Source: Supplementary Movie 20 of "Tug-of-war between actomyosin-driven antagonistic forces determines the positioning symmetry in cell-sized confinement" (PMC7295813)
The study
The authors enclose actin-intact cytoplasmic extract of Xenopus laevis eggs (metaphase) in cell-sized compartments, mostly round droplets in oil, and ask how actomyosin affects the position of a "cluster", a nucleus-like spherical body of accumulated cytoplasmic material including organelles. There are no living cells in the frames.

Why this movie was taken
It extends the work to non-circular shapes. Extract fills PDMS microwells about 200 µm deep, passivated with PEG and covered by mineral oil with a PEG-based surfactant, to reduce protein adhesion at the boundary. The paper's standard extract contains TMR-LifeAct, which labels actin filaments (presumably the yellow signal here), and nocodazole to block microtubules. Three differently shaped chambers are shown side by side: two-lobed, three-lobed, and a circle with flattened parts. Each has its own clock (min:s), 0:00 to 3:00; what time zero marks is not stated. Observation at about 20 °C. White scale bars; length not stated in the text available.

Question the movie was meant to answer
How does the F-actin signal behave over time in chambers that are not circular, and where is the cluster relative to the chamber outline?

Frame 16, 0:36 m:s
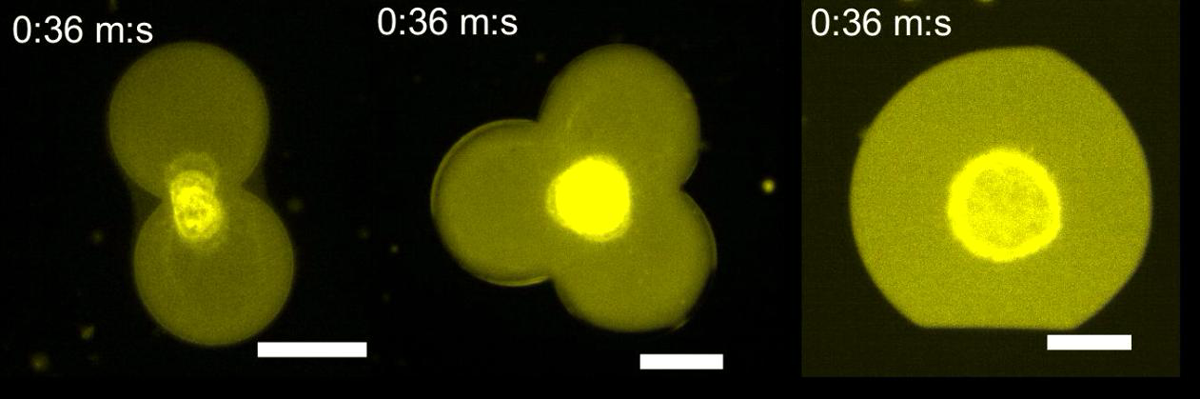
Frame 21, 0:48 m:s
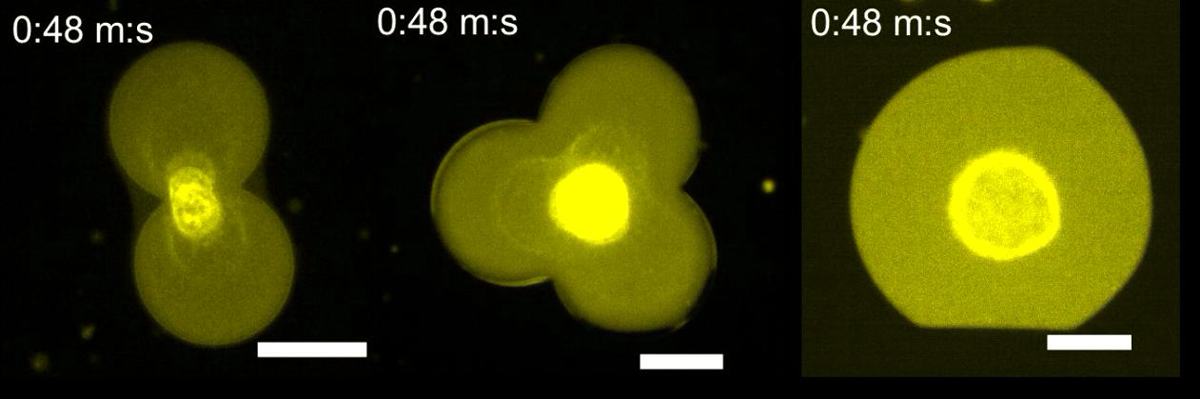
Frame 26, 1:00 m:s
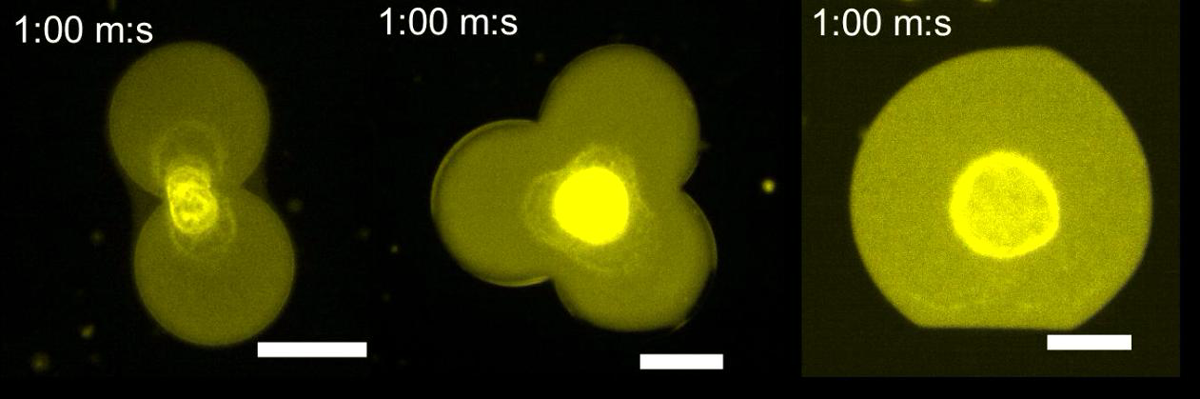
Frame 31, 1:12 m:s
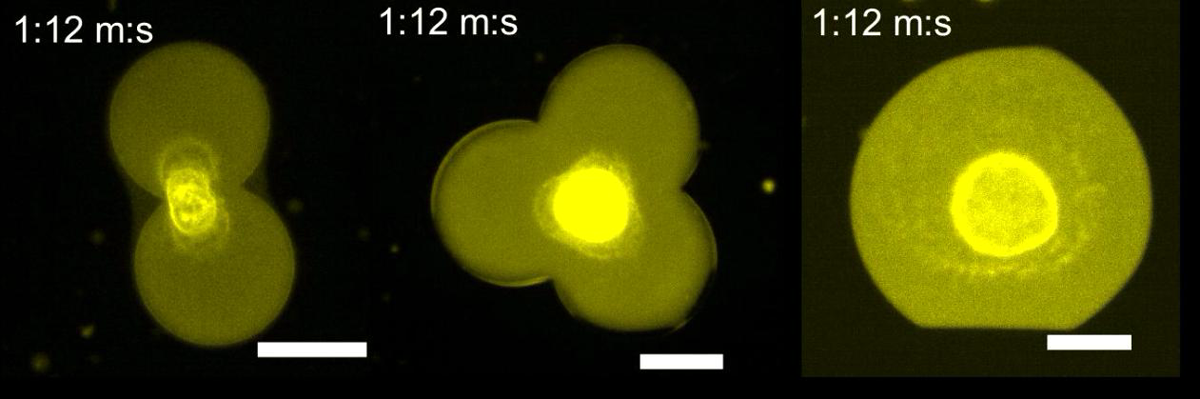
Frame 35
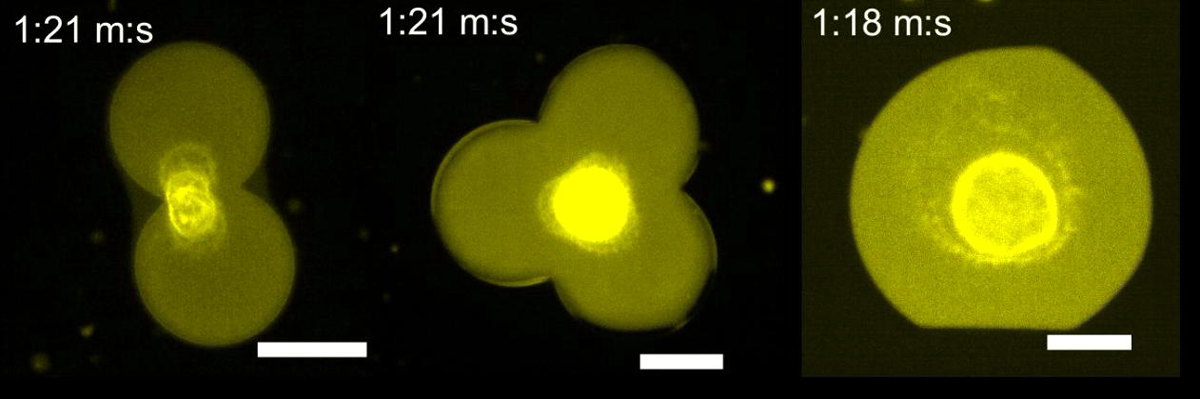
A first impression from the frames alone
Less of each network seems to be packed away before the next one forms. Seen: at the same stage of successive cycles the leftover actin around the cluster looks larger. In the three-lobed chamber it is a thin crescent at 0:36, a fuzzy fringe at 1:36, and distinct left and upper bulges at 2:36. In the two-lobed chamber the upper cap becomes a clear nested loop by 2:24 to 2:51, with a new arch forming outside it. Inference: the interval between waves stays near 60 s while delivery, compaction or disassembly slows, so generations increasingly overlap. Falling ATP, spent disassembly factors or a stiffer cluster could do this. It suggests that the wave clock and the clearing of the previous network are separate processes. The cycles may therefore be drifting rather than strictly repeating.

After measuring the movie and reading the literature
Some early actin waves leave thicker halos
In one of three chambers of frog egg extract, three successive actin waves that start about every minute each leave more uncompacted actin around the central body than the last; the change is weak in a second chamber and reversed in the third, similar inner-edge rises occur in two round droplets filmed from cluster assembly, and a 90-minute recording shows no lasting build-up.

The cluster in each chamber is fed by waves of contracting actin that start near the wall about once a minute. The first reader thought that in both lobed chambers each network is packed away less completely than the one before.

That holds clearly in one of three chambers. In the three-lobed chamber, after removing repeated frames, actin left just before the next wave rises from 0.147 to 0.192 to 0.230 above background, while peaks stay near 0.3. All twelve directions share the rise once the cluster is followed, and sharpness, noise and drift are steady. In the two-lobed chamber the change is small and its last point is not phase-matched. In the flattened circle the leftover falls. The bulges the reader compared are partly due to the cluster moving down about six pixels.

The interpretation is half supported. Outer crossings stay 60-63 s apart, while the last stretch in the three-lobed left lobe lengthens from about 20 to 30 to 33 s. In the two-lobed upper lobe fronts lag briefly and converge. Delivery near the cluster can slow without changing the clock; whether disassembly slows is untested.

Two round droplets filmed from cluster assembly show something similar, but only close to the cluster. Movie 1 troughs rise at 72 pixels and fall at 90 and beyond; Movie 6's control rises from 1.24 to 1.44. In both, peaks rise too and background falls, so the match is imperfect. In Movie 2 the inner shells rise modestly for 17 minutes, the outer shells fall, and all fall over 48 minutes. Persistent ageing is therefore a poor fit. With myosin activated by calyculin A the troughs are flat, in one droplet.

The best reading, which is inference, is a variable early transient in which a wave slows on meeting the remains of the last. A changing cluster shape or height, and chance differences between chambers, remain possible: the cluster is saturated and there are only three cycles.

The paper's kymographs (Fig. 1e, Supplementary Figs 6 and 9) display nested wave tails, and its theory explains slowing by density. The figure of the non-circular experiment has no time course. No passage read mentions a change between cycles, and searches found none; the nearest other paper opened describes steady contraction. What is left as new is a modest trend in one chamber. Unsaturated recordings over many cycles in several chambers would decide.

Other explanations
1. Change in cluster geometry or out-of-focus light, about 25%. For: cluster moves about 6 px, area above 235 grows about 10% (4265 to 4675), saturated core, probably epifluorescence of a deep well. Against: area above 2x background flat, sharpness steady and all sectors rise in the moving frame. Not excluded.
2. Extract ageing (ATP, disassembly factors), about 12%. For: monotonic over three cycles. Against: seen just after assembly in Movies 1 and 6, no lasting build-up in Movie 2, outer interval unchanged. Never tested directly.
3. Chance variation between chambers and cycles, about 13%. For: three troughs each, and the three chambers disagree. Against: in the three-lobed chamber the change is over ten times frame noise, but frame noise is not cycle-to-cycle variation, which cannot be estimated.
4. Extract withdrawal or concentration, about 5%. For: lower rim dims (11.1 to 3.6), lobe background rises 3-10%. Against: trend survives normalisation.
Slower delivery and slower disassembly cannot be separated with LifeAct intensity. Calyculin A, which activates myosin, gives flat troughs (1.33, 1.32, 1.33, 1.34) while CK666 rises 1.25 to 1.36: suggestive, one droplet each.

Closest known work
PMC7295813 (source, opened): the same waves, similar period, slowing near the cluster explained by density, turnover needed for persistence. Differs: no report that the leftover halo changes over cycles; this change is all that is left as new. PMC7173961 (opened, passages): nearest other paper; Xenopus extract droplets with a dense zone round a contraction centre, flow nearly stationary well beyond about 1 min turnover; continuous, no cycle-by-cycle halo. PMC6417862 (search opening only, not opened): local ADF/cofilin depletion lets actin networks grow longer; possible mechanism, other system. PMC8465277, PMC13639344: listed by search, not opened.

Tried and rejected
Focus, noise and drift as causes (steady). Repeated frames removed. Fixed-centre sectors mislead because the cluster moves. Automatic front tracking jumped onto the halo in several lobes; only the two-lobed top tracks are used. A check crashed on saturated or flat frames and was redone in a check. My earlier reading that the flattened circle merely shows no rise is replaced: normalised troughs fall. Movie 2 was sampled every 12 s, so its troughs are coarse. Movie 12 kymograph is dominated by the oscillating cluster. Five literature searches found no report of a growing halo.

